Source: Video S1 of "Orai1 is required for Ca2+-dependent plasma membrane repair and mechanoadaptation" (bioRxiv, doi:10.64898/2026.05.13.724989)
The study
The authors use human triple-negative breast cancer cell lines to ask whether EHD2, a protein associated with plasma membrane caveolae, and the calcium channel Orai1 have any role in how cells respond to mechanical force and repair plasma membrane damage.

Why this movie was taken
To watch EHD2 while the cell is pressed at one spot. A single MDA-MB-231 cell transiently expressing EHD2-mCherry (red, shows where the tagged EHD2 is) is imaged live by confocal microscopy at 37 °C. The pyramidal tip of an atomic force microscope cantilever indents the cell; the methods give a maximum force of 100 nN and a 20 s hold per indentation. Single panel, 16 frames; the printed clock runs from -74 s to 150 s, about 15 s per frame on average. Time zero is probably the start of indentation, but this is not stated. A white arrow probably marks the indentation site; it is not explained in the caption. There is no calcium reporter. Scale bar 5 µm.

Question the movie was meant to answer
Does the distribution or brightness of EHD2-mCherry change when the cell is locally indented, and if so where and when?

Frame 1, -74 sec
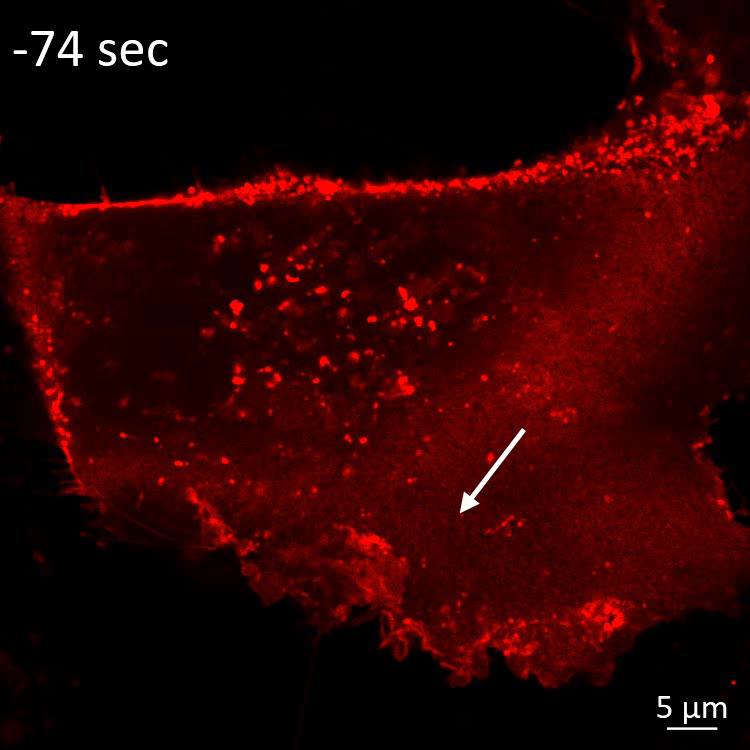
EHD2 is a membrane-binding ATPase that, in other cells, assembles into oligomers around the necks of caveolae, holding these small plasma membrane pits at the surface. Caveolae can flatten when tension rises, releasing spare membrane, and stretch can free EHD2 from them. Pressing a pyramidal tip into this MDA-MB-231 cell will load, and perhaps tear, one patch of membrane and its underlying cortex. The test is whether EHD2 leaves, stays or gathers there. Orai1 could link force to EHD2 through calcium entry, but calcium is not reported here.

The cell is probably still unpressed, and its EHD2 is already unevenly distributed. EHD2-mCherry is densest along the smooth, concave edge, which looks taut, and in dots down one adjoining side; these dots could be caveolar clusters, since single caveolae are too small to resolve. At the opposite, scalloped margin it outlines folds and loops, probably ruffles, where overlapping membrane may add to the signal. Larger spots deeper in the cell may be endosomes or clusters on the surface above or below. The haze between them fits a cytosolic or dispersed membrane pool. At the presumed target, EHD2 is dim and nearly uniform, with a short beaded cluster a few micrometres away, so local recruitment should be easy to detect there.

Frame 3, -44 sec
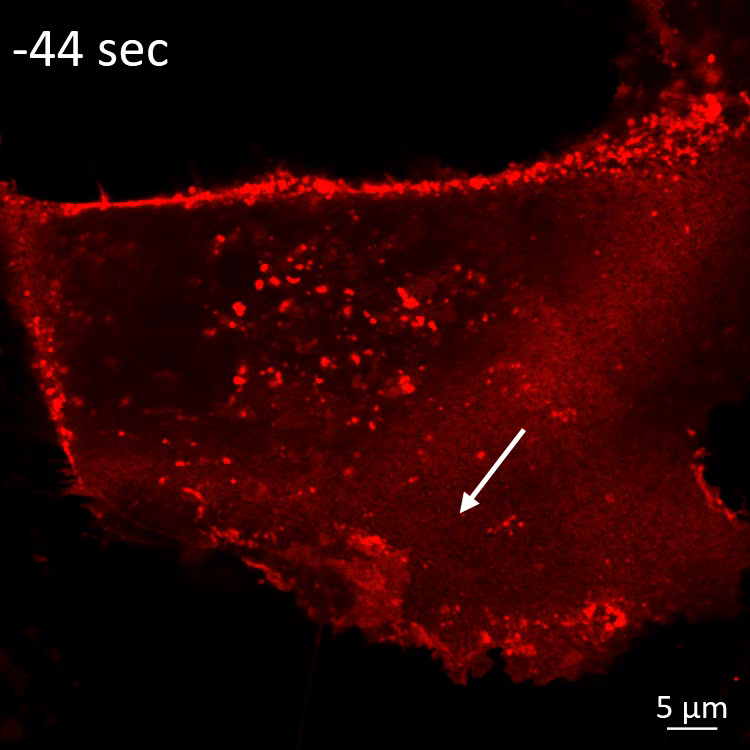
The cell is remodelling its ruffling margin on its own while the rest of its EHD2 holds still, which gives a baseline before the presumed indentation. Along that margin the loops collapse within about 15 s, and one lobe draws back into a thinner, straighter rim. Actin turnover probably drives this folding. EHD2 brightness there therefore likely follows membrane overlap as much as recruitment, and later changes in this zone should not be credited to force too readily.

EHD2 on the smooth edge and in its adjoining dots keeps almost the same pattern, as expected if it sits on stably anchored caveolae. Most of the larger interior spots also stay put, but a pair toward the target shifts by one to two micrometres, which suits mobile vesicles better than fixed surface clusters. At the target EHD2 remains dim and even, and the nearby beaded cluster is unchanged, so no local response has begun.

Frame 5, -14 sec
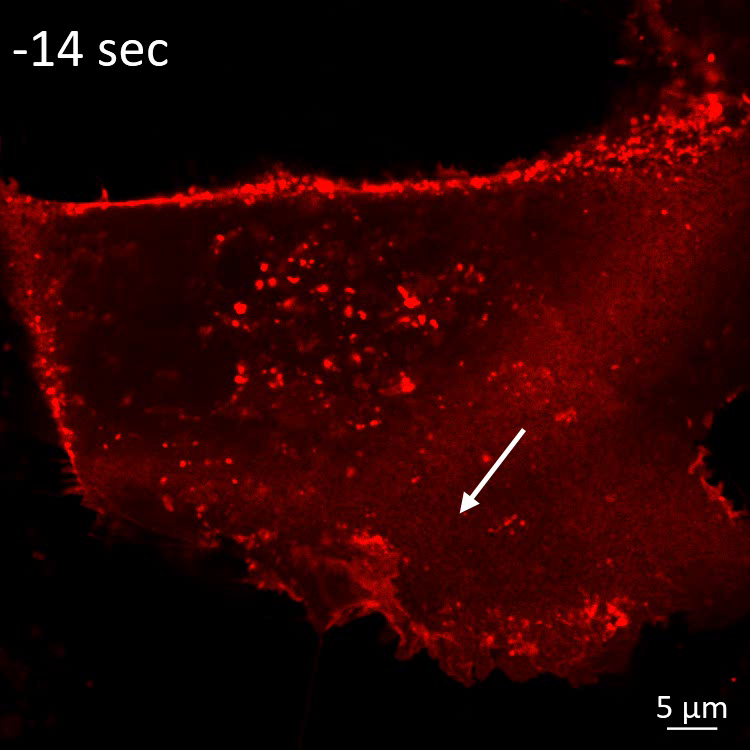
The cell is still remodelling its margin without visible force, now pulling one stretch inward while extending the next. Beside the ruffled fold the edge draws in steadily over 30 s, leaving a concave arch that hangs from a pointed corner where a thin fibre runs out onto the substrate. That shape suits a membrane edge under contractile tension, held at a remaining adhesion, with the fibre probably a retraction fibre. Next to it the scalloped lamella fills in a notch, probably by actin-driven protrusion.

EHD2-mCherry brightens along the withdrawing rim. Recruitment to newly curved or slackened membrane is possible, but piled-up folds would look the same, and without a general membrane marker the two cannot be separated.

About 10 µm away, the presumed target keeps its dim, even EHD2, and the beaded cluster beside it holds its pattern. The diffuse pool looks slightly fainter in places, perhaps from focus or bleaching, so a small later dimming would be weak evidence of EHD2 release.

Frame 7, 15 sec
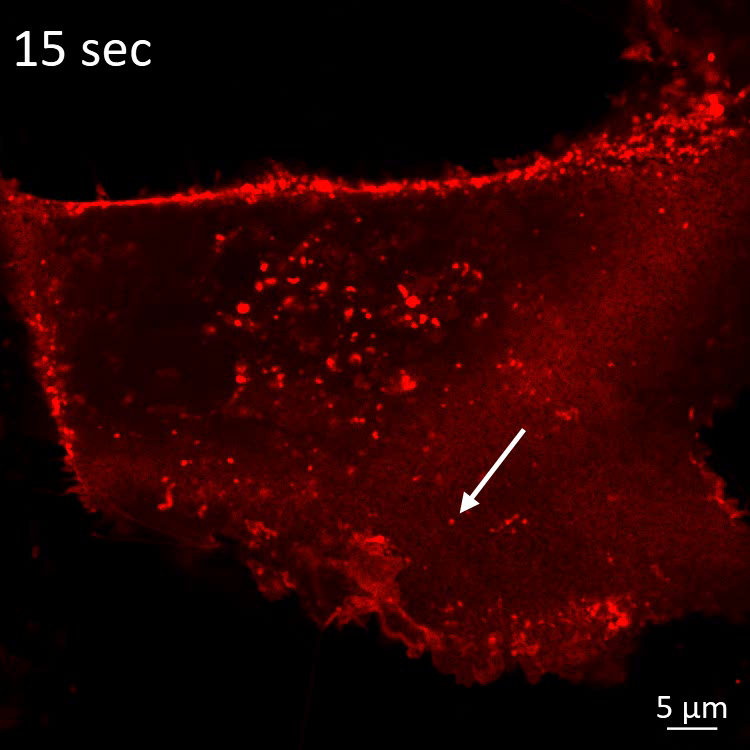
The tip presses a pit into the cell, and EHD2 then gathers at its centre. At 0 s the diffuse EHD2-mCherry at the target falls to about half across a patch nearly 2 µm wide, beside the arrow's point, as expected if the tip pushes membrane and cytoplasm out of this optical plane. Contact therefore began after -14 s. No EHD2 ring outlines the pit. By 15 s the pit has filled, so the tip has probably lifted, and a compact spot about half a micrometre across sits within about 0.2 µm of where the pit's centre was. That match in place and time favours a link to pressing. EHD2 could be oligomerising on membrane the tip bent or tore, but a vesicle or material left by the tip would look similar.

The change is local: EHD2 keeps its pattern along the smooth edge and in the beaded cluster. Near the far corner, almost 30 µm away, an EHD2 structure grows to 2-3 µm long, but it was already enlarging at -14 s, before any pit was visible. The ruffling margin keeps folding as before.

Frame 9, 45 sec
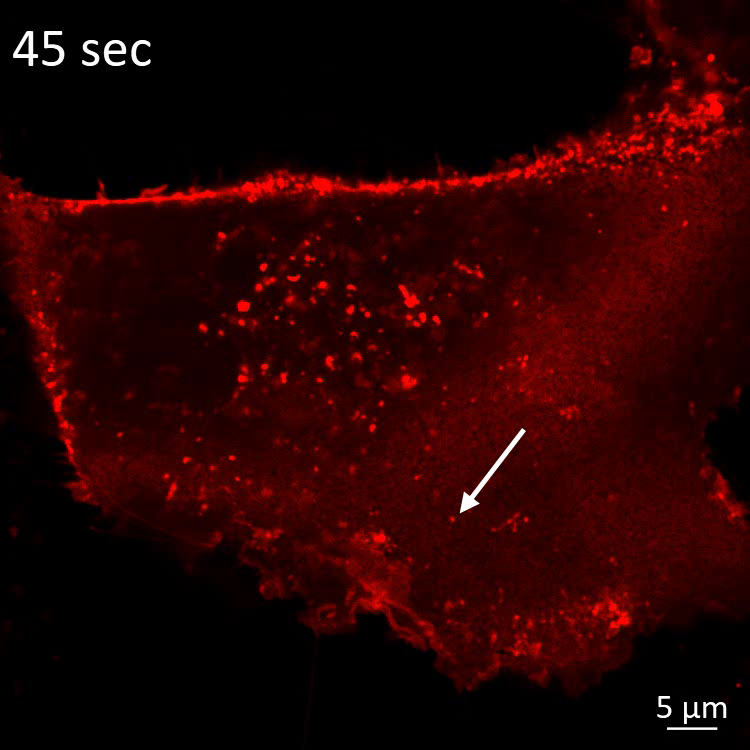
The EHD2 dot at the pressed site outlasts the pit, so the tip is not what holds it there. It stays within a fraction of a micrometre of the same place at 15, 30 and 45 s, while the surrounding haze shows no remaining depression. A stable oligomer on bent or damaged membrane would fit, since EHD2 is stably associated with caveolae in other cells (PMC7054752), but so would a docked vesicle. The dot has not grown or brightened, and no ring or patch has formed around it, so any accumulation so far is small. In zebrafish muscle, EHD2a likewise stays roughly constant at laser wounds (PMC10831942), though a tip may load membrane differently.

The beaded cluster nearby only rearranges slightly, and EHD2 along the smooth edge keeps its pattern, so distant caveolae still show no obvious release. At the corner holding the retraction fibre, the cell pushes out a small looped lobe, reversing its earlier withdrawal. This probably continues the actin-driven ruffling seen before time zero.

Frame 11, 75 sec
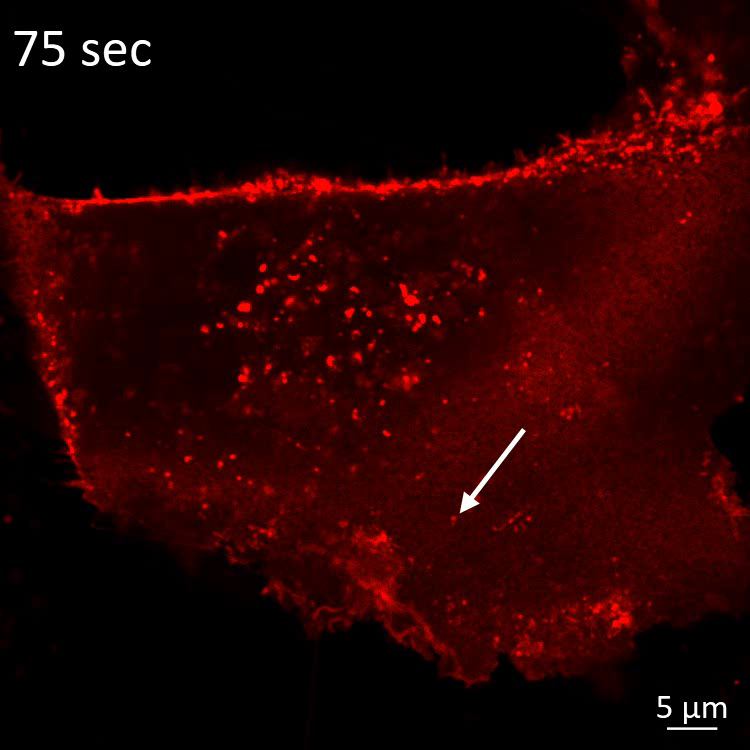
The cell keeps its small EHD2 assembly at the pressed site for about a minute now, well after the pit closed, and the assembly changes shape slightly. The main dot stays within a few tenths of a micrometre of its first position at 60 and 75 s, neither larger nor brighter, but a fainter knob now extends about half a micrometre toward the ruffling margin. That could be a second small cluster or a short EHD2-coated tubule; EHD2 can scaffold membrane tubes in vitro (PMC13427840). If repair were drawing in much EHD2, a growing patch or ring would be expected. A small stable cluster on bent membrane, or a docked vesicle, still fits. Without a dye or calcium signal, this movie cannot say whether the membrane tore.

The larger change is at the ruffling margin, where the scalloped lamella thins and withdraws by one to two micrometres while a notch opens in it. The looped lobe by the retraction fibre also shrinks into folds. Similar remodelling preceded time zero, so force need not be the cause. EHD2 along the smooth edge and in the beaded cluster largely keeps its pattern.

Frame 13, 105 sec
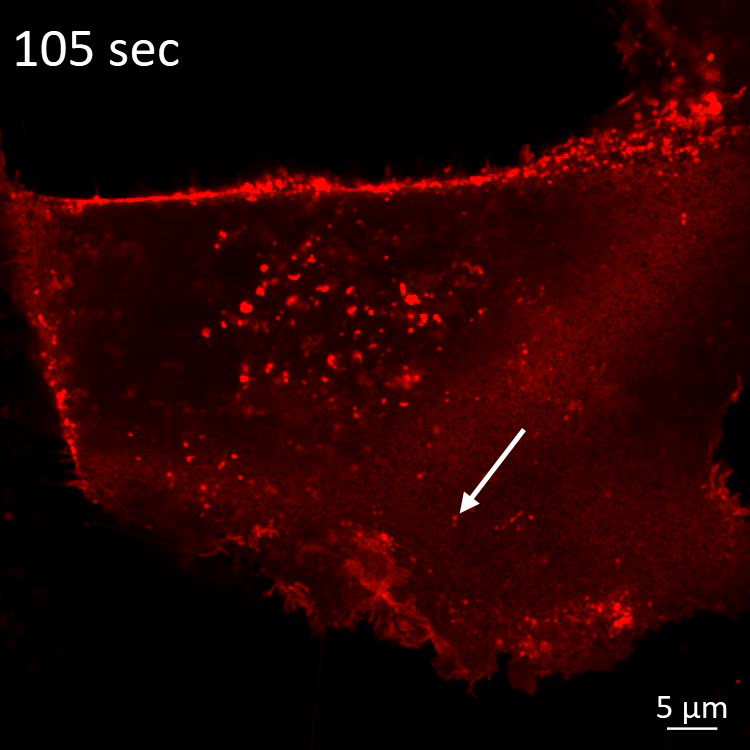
The cell keeps the small EHD2 cluster at the pressed site, now about 90 s after it first appeared, and still does not enlarge it into a patch or ring. The dot and the nearby beaded cluster shift together by only about 0.2 to 0.3 µm, near the resolution limit. The beaded cluster was already creeping this way before pressing, while the smooth edge hardly slides along its length, so a slow flow of the cortex carrying both explains this better than stage drift. It also weakens the idea of a freely moving vesicle, though a docked one remains possible. The fainter knob persists at 90 and 105 s and now reaches about 0.7 µm from the main dot, so the assembly is a short doublet or tubule here.

The margin remains the most active region. Folds near the retraction fibre break into short finger-like projections, the lobes beside the notch creep outward, and a thin rim extends at the far concave edge. Actin-driven ruffling and retraction probably continue, while EHD2 along the smooth edge stays in place.

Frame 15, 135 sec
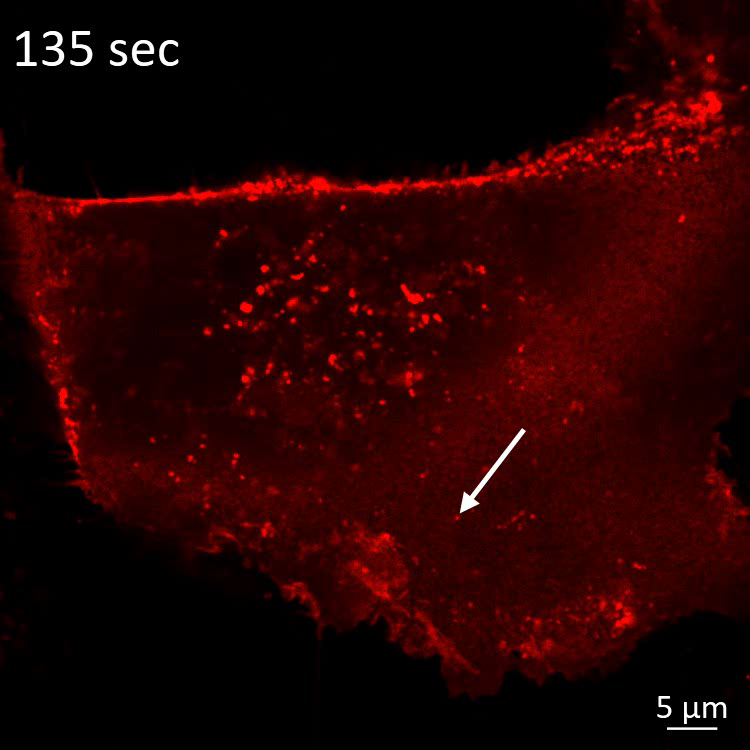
The cell fills in the notched part of its ruffling margin, while the small EHD2 assembly at the pressed site persists without growing. Between 105 and 135 s, lobes on both sides of the notch merge into a flat, dim lamella, leaving a bright EHD2-mCherry ridge behind the new edge. Actin-driven protrusion probably advances the thin membrane while older folds lie over or behind it. The finger-like folds near the retraction fibre condense into one compact ruffle, and the thin rim at the far concave edge withdraws, so margin remodelling stays local and reversible.

The pressed-site dot dims slightly at 120 s and its side knob weakens, then disappears by 135 s, leaving a single point. The doublet or tubule was therefore transient: its outer part may have retracted, detached or left the focal plane. A new, brighter pair of spots appears near 135 s almost 20 µm from the target. EHD2 structures thus also appear without direct pressing, so the pressed-site dot is linked to force mainly by its match to the pit in place and time. The smooth edge keeps its EHD2 pattern.

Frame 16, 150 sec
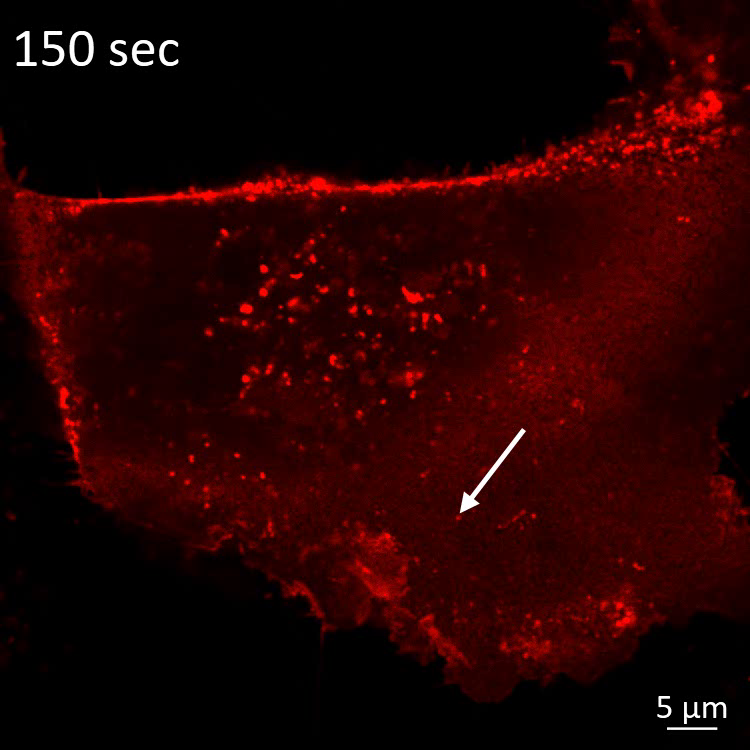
The cell ends the movie with its small EHD2 cluster still at the pressed site, about 135 s after it first appeared, and still a single dim dot with no patch or ring around it. Its signal is somewhat under a third weaker than at first, while the beaded cluster and diffuse pool have faded too, so much of the loss may be bleaching. This persistence fits a stable EHD2 oligomer on membrane bent or injured by the tip, but a docked vesicle is not excluded. The pair of spots almost 20 µm away is still there 15 s on, too short a time to compare its stability with that of the dot.

The ruffling margin keeps reshaping: the bright ruffle behind it smooths into a broader fold, the edge beside the retraction fibre straightens, and the lowest lobe creeps outward, probably through continuing actin turnover. EHD2 along the smooth edge and in the beaded cluster keeps its pattern.

Any visible response to indentation is therefore local, small and early, without obvious cell-wide redistribution. In one cell and one optical plane, without a wound marker, it cannot be tied to repair or to Orai1.

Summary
EHD2 oligomerises on curved membrane and, in other cells, stabilises caveolae at the surface. In this MDA-MB-231 cell, EHD2-mCherry is densest along the smooth concave edge and in dots down the adjoining side, probably caveolar clusters. It also marks ruffles, larger interior spots that may be endosomes, and a diffuse pool. From -74 to -14 s the ruffling margin already collapses, withdraws and extends, probably through actin turnover, while EHD2 at the target stays dim and even. At 0 s a pit nearly 2 µm wide, with about half the diffuse signal, marks the tip pressing in. By 15 s the pit has filled and one dot, about half a micrometre across, sits where its centre was. The dot carries a fainter knob from 60 to 120 s, loses it by 135 s and remains as a faint point at 150 s, without a ring or patch. The margin keeps remodelling, including filling a notch between 105 and 135 s. EHD2 along the smooth edge and in the nearby beaded cluster largely keeps its pattern.

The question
Yes locally, but the change is small. EHD2-mCherry first drops where the tip displaces the cell (0 s; compare -14 s), then a small spot appears within about 0.2 µm of the pit's centre by 15 s and stays to 150 s. Companion calcium movies show similar pits from the clock's zero for roughly 20 s at most, or slightly later in one cell, supporting zero as about the time of contact. The match in place and time fits modest, rapid local recruitment, but a docked vesicle or material left by the tip is possible. The dot does not build up, and other EHD2 structures come and go without direct pressing. In zebrafish muscle, EHD2a likewise does not accumulate at laser wounds (PMC10831942). No cell-wide redistribution is obvious: the smooth edge and diffuse pool both fade by about a quarter, gradually and from before time zero, as bleaching would do. Ruffle changes also began before time zero. One cell, one optical plane and no membrane or wound marker leave recruitment, repair and any Orai1 role unproven.

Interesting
1. EHD2 is dense on the smooth, taut-looking edge and keeps its pattern while the ruffling margin changes shape. Caveolae may concentrate where the edge bears tension. The pattern is clear, but the cause is a guess. Co-image caveolin-1, a membrane dye and a tension probe, then inhibit myosin.

2. The pressed-site dot and the beaded cluster drift the same way, by about 0.6 to 0.8 µm from 45 to 150 s, while the smooth edge hardly slides along its length. The cluster's drift began before pressing. A slow cortical flow carrying both is likelier than stage drift, and argues against a freely moving vesicle. Confidence is moderate. Use TIRF where accessible, with substrate beads and an actin marker.

3. The pressed-site dot has a fainter knob, about 0.5 to 0.7 µm away, from 60 to 120 s, which is then lost. It could be a short EHD2-coated tubule that retracted or pinched off, or a second cluster leaving focus. Its presence is fairly sure, but its nature is a guess. Use fast z-stacks with a membrane dye and caveolin-1.

4. EHD2 structures also change far from the tip: one near the far corner lengthens to 2-3 µm around time zero and shrinks by about 60 s, and a pair of spots appears near 135 s almost 20 µm from the target. The first began enlarging before the pit was seen, so a link to force is doubtful. Compare spot and tubule rates with unpressed cells.

